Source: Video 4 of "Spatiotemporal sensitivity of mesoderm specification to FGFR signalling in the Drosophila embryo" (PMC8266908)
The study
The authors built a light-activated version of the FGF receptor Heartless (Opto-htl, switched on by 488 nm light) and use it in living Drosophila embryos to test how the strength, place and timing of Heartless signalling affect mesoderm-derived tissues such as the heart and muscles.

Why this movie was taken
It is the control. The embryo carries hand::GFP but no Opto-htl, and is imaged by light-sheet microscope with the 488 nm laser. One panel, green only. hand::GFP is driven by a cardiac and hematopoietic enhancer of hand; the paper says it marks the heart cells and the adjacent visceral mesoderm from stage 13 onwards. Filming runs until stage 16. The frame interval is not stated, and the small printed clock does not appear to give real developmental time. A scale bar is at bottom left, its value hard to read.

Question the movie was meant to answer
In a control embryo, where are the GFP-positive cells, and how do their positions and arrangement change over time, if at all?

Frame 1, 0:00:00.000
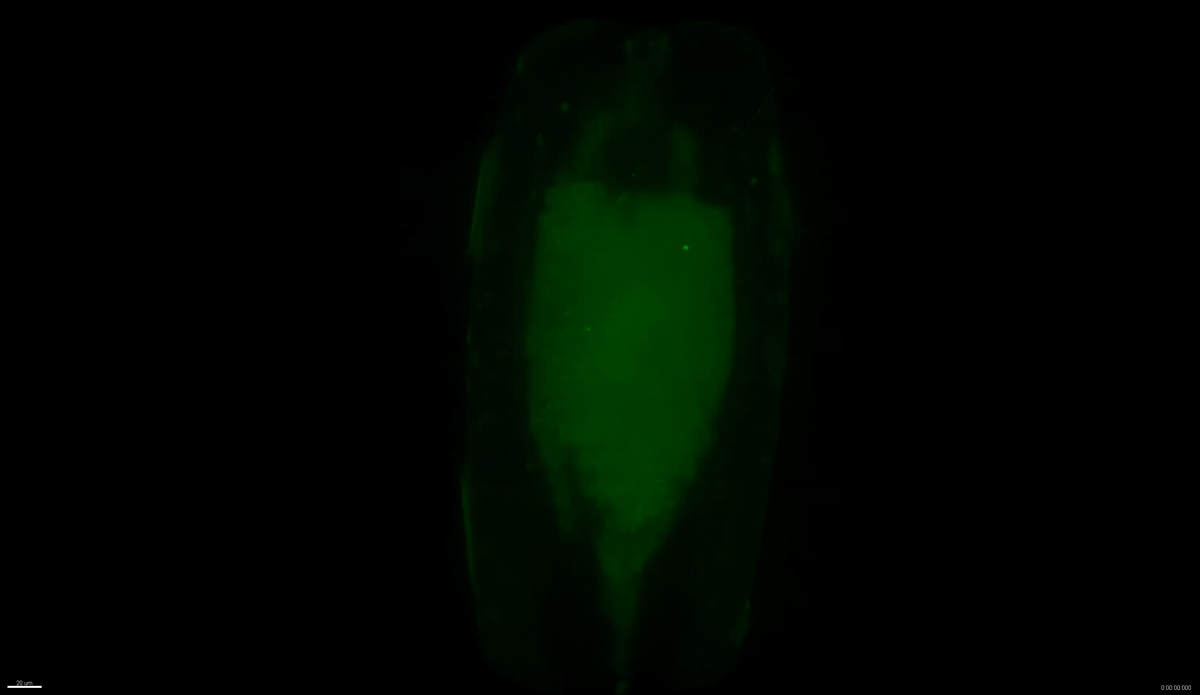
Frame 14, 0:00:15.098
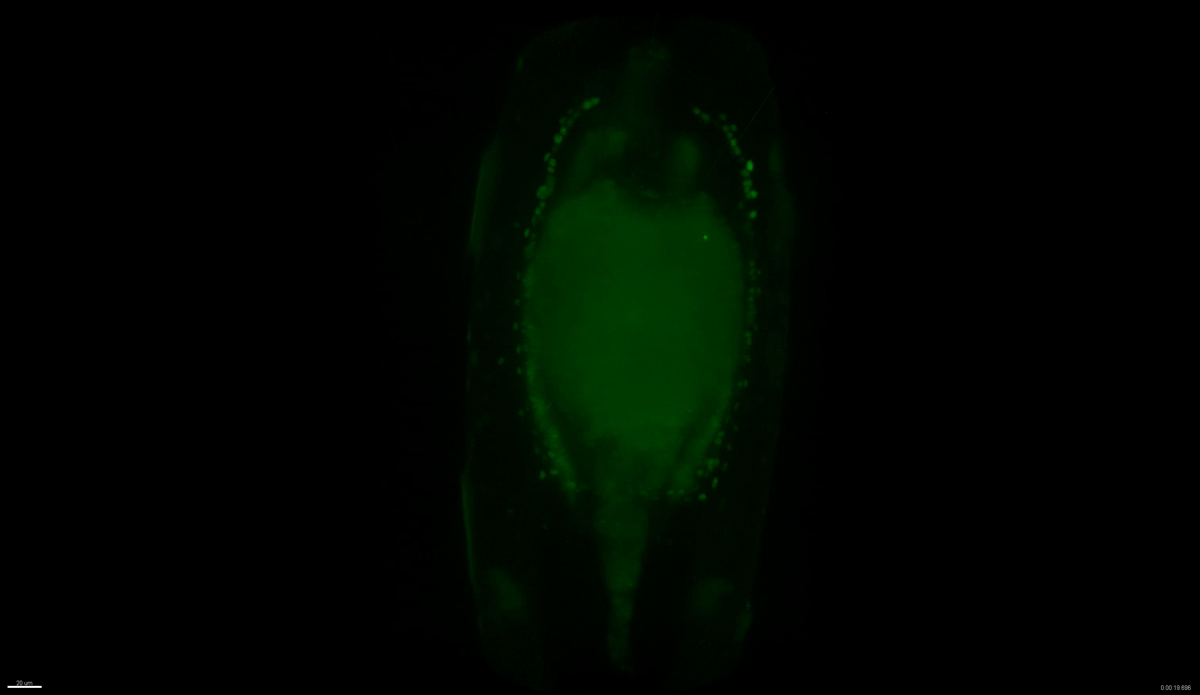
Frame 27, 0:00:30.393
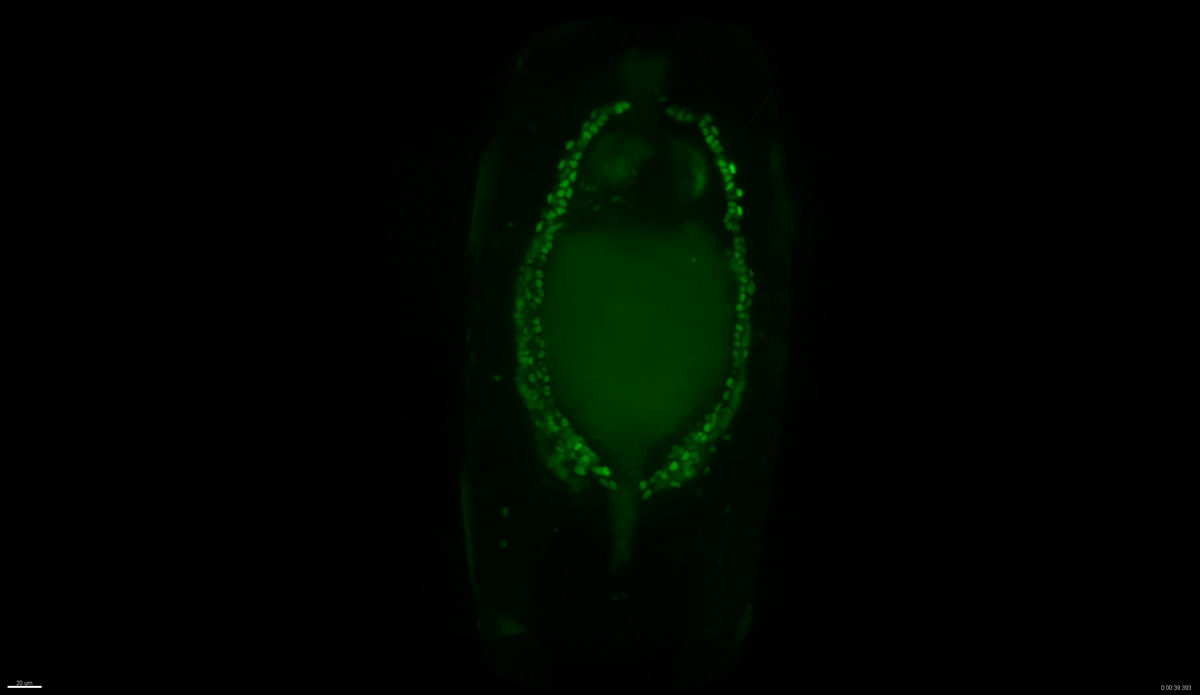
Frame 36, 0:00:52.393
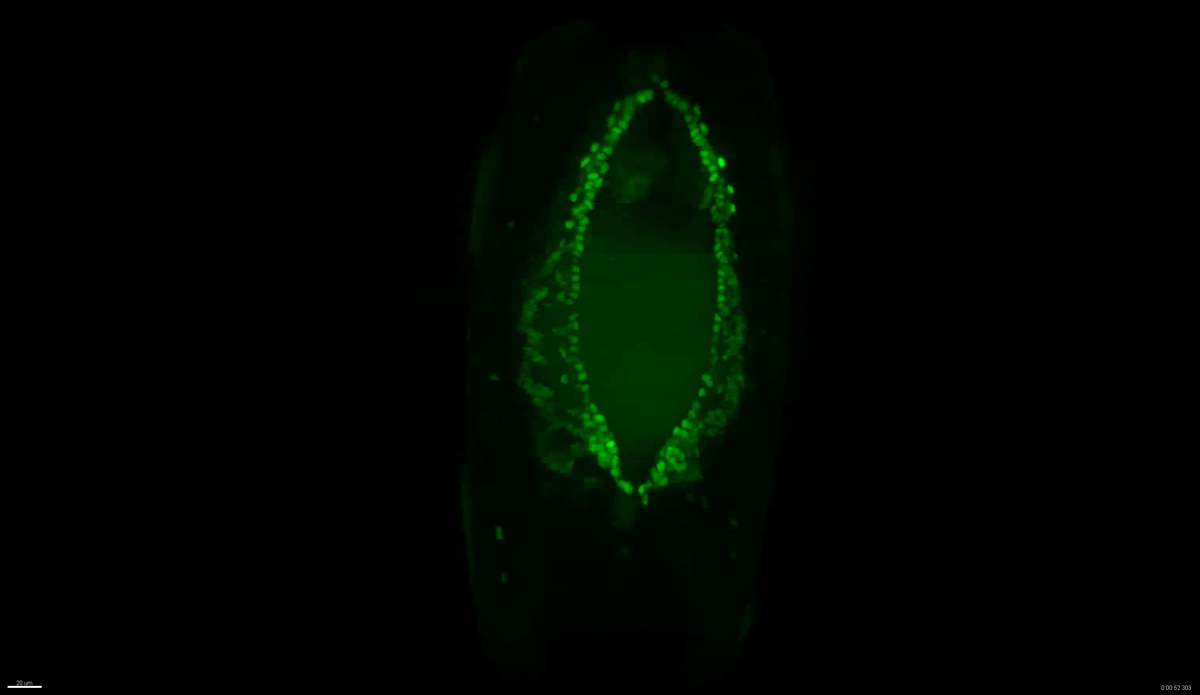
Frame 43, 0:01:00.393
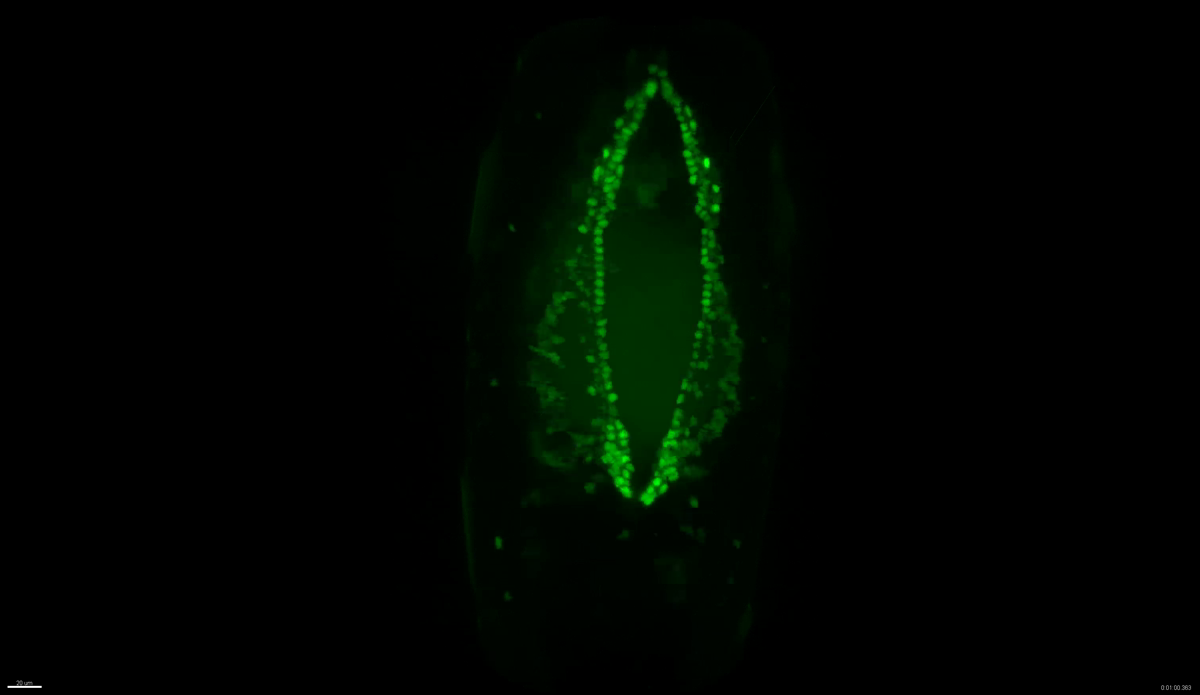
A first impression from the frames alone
The anterior-posterior axis in the notes may be reversed: the bulb could be lymph gland and the lasting gap the heart-proper lumen. The frames show that the heart end with the lasting lens-shaped gap lies almost at the tip of the embryo. The bulb end stops well short of the other tip, leaving roughly a quarter of the body free of heart. Early on, the yolk sends a narrow wedge into that heart-free end, between two dark masses. A short tail and a few paired cells continue beyond the bulb. From established knowledge, the heart proper ends near the posterior tip and has the wider lumen. The anterior aorta stops behind the head, carries compact hand-positive lymph glands, and ends in an outflow and anchoring region. The inference is that the bulb fits coalescing lymph glands, the tail fits aortic outflow cells, and the yolk wedge fits yolk between the brain lobes. The notes only presumed the opposite polarity. If it is reversed, the apparent late anterior sealing becomes earlier pairing of the aorta and a wider posterior heart chamber.

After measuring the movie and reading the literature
The bulb end of the heart faces the head
In this control fly embryo the end of the heart tube with the bright bulb points to the head and the end with the longer-lasting gap points to the tail, so the earlier notes had front and back swapped; that the bulb is blood-forming gland and the gap a heart chamber is likely but was not stained for.

Identity was not tested: this movie has no lymph gland, Hox or lumen marker, so the names given to the bulb and gap are inferences. Polarity was tested and holds. The head is at the bottom, at the bulb end.

A Drosophila heart tube has a narrow aorta in front, flanked by lymph glands, and a wider heart proper near the tail. In this control embryo the tube leaves about 4% of the outline free past the gap end and at least 23% past the bulb. Early yolk tapers into the bulb-end body, and scattered cells and two unidentified GFP patches lie beyond the bulb.

The paper's figures settle orientation. The hand::GFP control in Fig 4B is marked A at the thick end and P at the other. Labelled Tinman stainings in Supplementary Figs 3 and 4 show the heart ending near P, with a long heart-free stretch at A. The lateral view of the same embryo agrees, with a curved gut loop at the gap end. The text does not name the bulb, and the movie legend omits orientation.

The bulb forms from two lateral clusters meeting at the midline, at the place and stage published for lymph glands. It appears in 3 of 3 hand::GFP embryos opened, although one has a malformed heart with clusters at both ends.

The gap is deeper away from the bulb in 2 of 2 intact hearts. At frame 73 its valley is 0.16-0.22 of flanking brightness, against 0.56-0.82 on the bulb side. The difference has limits: at frame 59 both regions are open, at frame 100 the contrast has nearly gone, and the second embryo shows no clear contrast at frame 25. Later posterior closure therefore explains part of it; a wider heart-proper lumen is the likely reason but is not shown by nuclei.

Nothing here is new biology. The nearest work is live Hand-RFP imaging of the lymph gland and the known aorta-heart lumen difference. A mid-tube contact before posterior closure (frames 63-65) is left as a one-embryo description.

The useful result is a correction: what the notes called late anterior sealing is later closing of the posterior heart.

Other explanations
1. Gap end is anterior (the original notes): 2%. For: nothing in the pixels; only the habit of showing the head up. Against: Fig 4B, Supp Figs 3-4 and the lateral view.
2. Bulb is mostly extra pericardial cells or crowded cardioblasts: 12%. For: no marker, saturated, and anterior cardioblasts and pericardial cells must run through it; the illuminated Opto-htl heart shows that cardiac clusters can look alike. Against: paired clusters coalesce at the place and stage known for lymph glands; 3 of 3 embryos have it.
3. Gap is only later closure of the posterior part, or tilt, not a wider lumen: 25%. For: it shrinks steadily and is nearly gone at frame 100; nuclei do not show a lumen. Against: seen in 2 of 2 intact hearts, and published lumens are wider there.
4. Display brightness: 1%. Against: the gap measure is a local ratio, and the bulb is wide before heavy saturation.

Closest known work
Nearest: PMC11698496 (opened): live Hand-RFP shows lymph gland and cardioblasts migrating together and coalescing by stage 16. Same process, with markers for the niche cells. Nothing is left as new about the bulb.
PMC3694841 (opened): extremely narrow anterior aorta, significantly larger heart lumen; cross-sections rather than live nuclei. Nothing new about the posterior chamber.
PMC5825839 (opened): wide posterior heart proper, narrow aorta, anterior outflow. PMC7259718 (opened): posterior third is the wider heart. PMC8883574 (opened): lymph gland along the anterior vessel. PMC13227416 (opened): live heart closure, anterior left; passages read give no order along the axis.
Left over: a description of closing order in 1 embryo.

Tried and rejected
Row-by-row gap width in late frames: it measured heart-to-gut spaces, so a band-averaged valley ratio was used, itself unreliable where the heart is tilted. Closure rates: duplicated frames and unreliable clock. Bulb cell counts: saturation. Dark Opto-htl movie as proof of polarity: its ends are unlabelled. My earlier remark that mixed display orientation caused the notes' mistake is withdrawn as untested.

